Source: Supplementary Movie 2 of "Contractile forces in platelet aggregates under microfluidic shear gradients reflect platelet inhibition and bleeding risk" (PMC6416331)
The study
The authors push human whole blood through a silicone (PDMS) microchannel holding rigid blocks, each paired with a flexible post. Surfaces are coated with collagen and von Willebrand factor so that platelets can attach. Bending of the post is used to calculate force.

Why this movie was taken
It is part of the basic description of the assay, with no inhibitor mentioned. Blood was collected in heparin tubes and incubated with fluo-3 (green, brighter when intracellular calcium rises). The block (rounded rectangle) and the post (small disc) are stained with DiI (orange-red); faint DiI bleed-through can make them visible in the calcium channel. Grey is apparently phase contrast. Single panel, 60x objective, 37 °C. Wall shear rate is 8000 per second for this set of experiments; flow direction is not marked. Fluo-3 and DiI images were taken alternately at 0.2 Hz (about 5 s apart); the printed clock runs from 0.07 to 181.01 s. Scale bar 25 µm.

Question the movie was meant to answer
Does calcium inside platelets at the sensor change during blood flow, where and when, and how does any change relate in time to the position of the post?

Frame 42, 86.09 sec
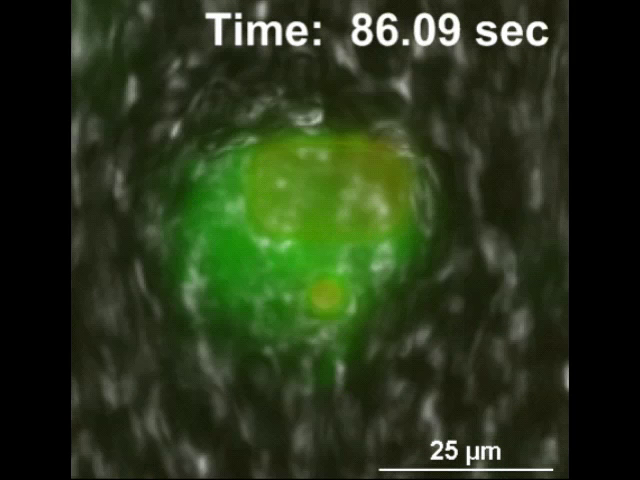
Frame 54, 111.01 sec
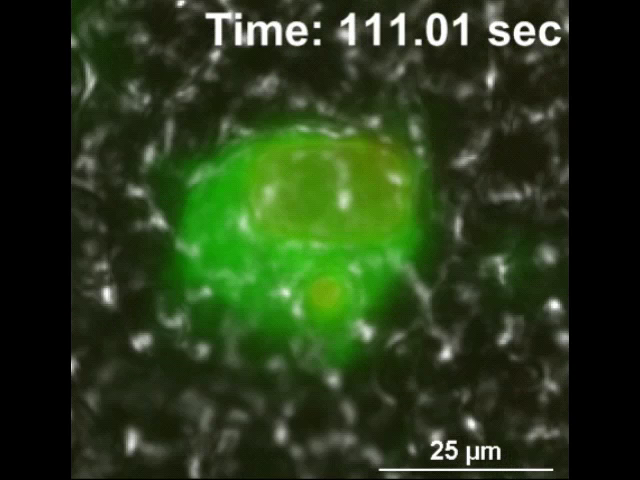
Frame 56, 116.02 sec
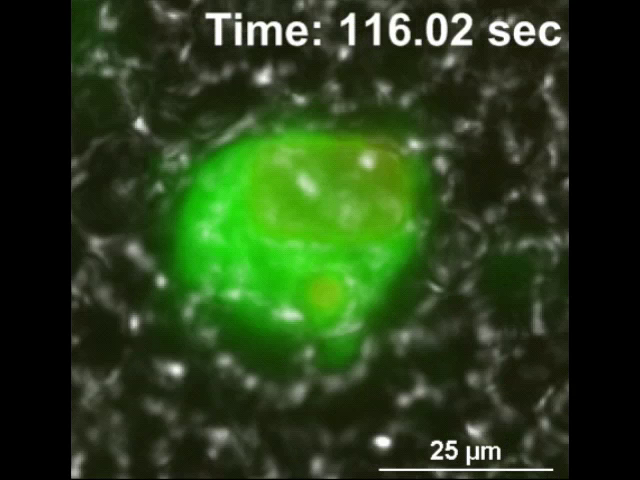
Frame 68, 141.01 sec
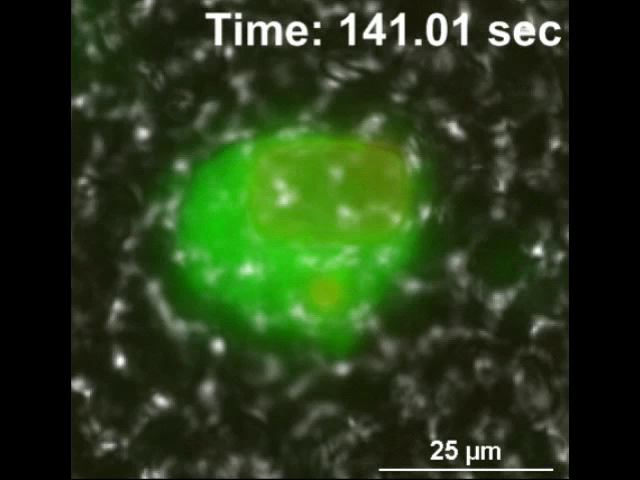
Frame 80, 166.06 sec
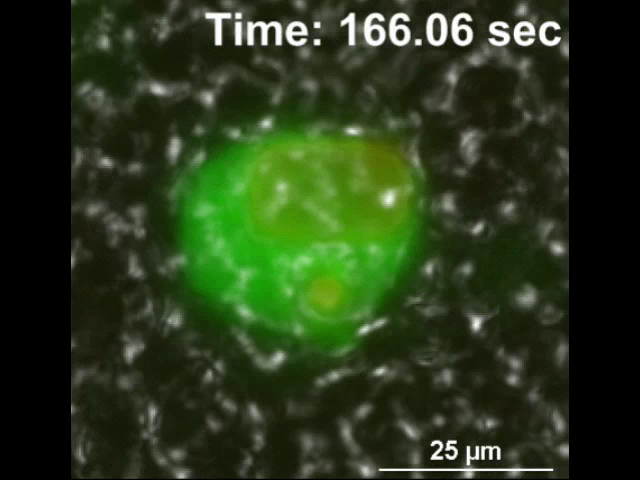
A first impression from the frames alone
Second, plug-wide calcium rise in resident platelets once blood has almost stopped. Seen: fluo-3 is lowest at about 91-101 s, rises at 106-111 s, jumps between 111 and 116 s and stays high near 121 s. The plug footprint hardly changes, and blood cells have already lost their streaks. DiI in the block does not brighten in parallel. Known: flow washes away ADP and thromboxane A2, which can raise platelet calcium. Inference: poor washout lets the plug re-excite itself almost in step. This would be a chemistry-driven phase, distinct from the first rise under fast flow. The background describes nothing biphasic.

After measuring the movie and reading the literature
Clot calcium rises again as flow nearly stops
In one platelet clot in one movie, the calcium dye fades for 45 seconds and then nearly doubles across the whole clot within about 20 to 30 seconds, as the blood around it loses its visible streaming; the paper's own graph already shows a similar late rise that its text does not mention, and the cause is untested.

The claim about cause cannot be tested here: there is one plug, no controlled stop of flow, no inhibitor and no second calcium movie. What follows is a confirmed observation with an unproven explanation.

A platelet plug grows beside the block and post, its calcium dye lights up, and then fades. It does light up again. In a fixed region inside the plug, fluo-3 falls from 124 at 46 s to 65 at 91 s, climbs to 127 at 121 s and falls to 88 by 171 s. Split into 80 tiles, all 80 are more than 1.3 times brighter at 116-126 s than at 91-101 s; in the preceding null window none is, and afterwards all 80 dim. Background and DiI do not follow, nothing is saturated, block edges stay equally sharp, and the rise is larger off the block than over it, so display or focus is unlikely. New platelets may add to the rise, since 79 of 80 tiles stay above their trough, but the dimming argues against that as the main cause.

Flow fails too. Streaks are marked from 51 to 61 s and shrink until the pattern has no direction at 106-111 s, while the signal climbs. The blood is not still, and no speed can be given. Several facts sit badly with lost flow as trigger: the turn starts weakly at 96-101 s while streaks remain, signal falls during most of the slowing, and it falls again later while flow stays low.

The paper partly has this. Fig. 2d, averaged over sensors of one donor, shows the trace bottoming near 85-90 s and roughly doubling by 120 s. The text says only that calcium subsided, as does the reply to reviewers; the supplement has no calcium data that I could find. The figure cuts both ways: it suggests the rise repeats, but if flow there was constant it refutes the flow explanation in favour of plug age.

Prior work makes the flow reading ordinary. Stopping flow is known, through an open summary of Muthard and Diamond, to let ADP and thromboxane build up and speed contraction; I could not read the original. Synchronous calcium in static aggregates is known, but driven by thrombin and not by ADP or thromboxane.

I put the fluorescence rise as real at 85%, loss of flow as its trigger at 40%, plug age at 35%, and ADP/thromboxane at 25%. What is left is small: a published second rise that the paper does not discuss, and one movie in which flow fails at that time.

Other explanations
1. Age-dependent second phase of platelet activation that coincides with slowing. For: Fig. 2d trough near 85 s and rise to 120 s under nominal 8000 per s. Against: flow in those runs is not shown. 35%; not separable from the leading reading here.
2. Thrombin-driven synchrony as in PMC5459805. For: near-synchrony in one aggregate; thrombin retained when flow fails. Against: heparinised blood; signal subsides. 8%.
3. New platelets thickening the plug. For: thresholded area grows; a patch to the right brightens earlier, 17 to 34 between 76 and 116 s; signal at 161-181 s is still above trough in 79 of 80 tiles, so an added-platelet share is possible. Against: rise in about 20 s, then fall in 80 of 80 tiles; authors report minimal accumulation at 500 per s or less. 8% as main cause.
4. Display, gain or focus change. Against: flat background and DiI, unequal regional rise. Raw data absent. 5%.
5. Red-cell shading or dye concentration by contraction. Cells overlie the plug, but block DiI does not brighten, and a contracted plug should not dim. 4%.
6. Falling drag itself changing calcium: signal falls through most of the slowing. Not excluded.

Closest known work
Nearest opened: PMC7596481 (passages read), which summarises Muthard & Diamond 2012: abrupt stop of flow sped clot contraction 5-6 times, dependent on ADP and thromboxane that rose when flow stopped. Same: loss of flow activates an existing clot. Differs: readout is contraction. The 2012 paper itself is not read (the id I tried is not in the open collection), so whether it measured calcium is unknown.
PMC5459805 (passages read): fluo-4 goes synchronously high in static aggregates before ballooning, thrombin-dependent, insensitive to ADP/TXA2 block. Same: within-aggregate synchrony; differs: no flow change, and it speaks against ADP/TXA2 as a necessary synchroniser.
PMC9192180 (passages read): flow stopped after 7.5 min at 100/s; contraction reduced by inhibitors; no calcium in passages returned.
PMC6499828 only cites Muthard; PMC3752459 no match.
Left as new: only the coincidence of the late rise with failing flow, in one plug.

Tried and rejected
Uniform gain change: rejected, regional ratios differ and background is flat. Saturation: none. Refocus: block edges and DiI stable. Min-to-max tile ratio: replaced by fixed-time windows with a null, because it is biased upward. Propagating front: none seen at 5 s sampling. Complete stasis: rejected, cells rearrange between frames. Step in post pulling: not significant and tracking noisy. Movie 1 as calcium control: no calcium channel. Calcium in the supplement: none found.

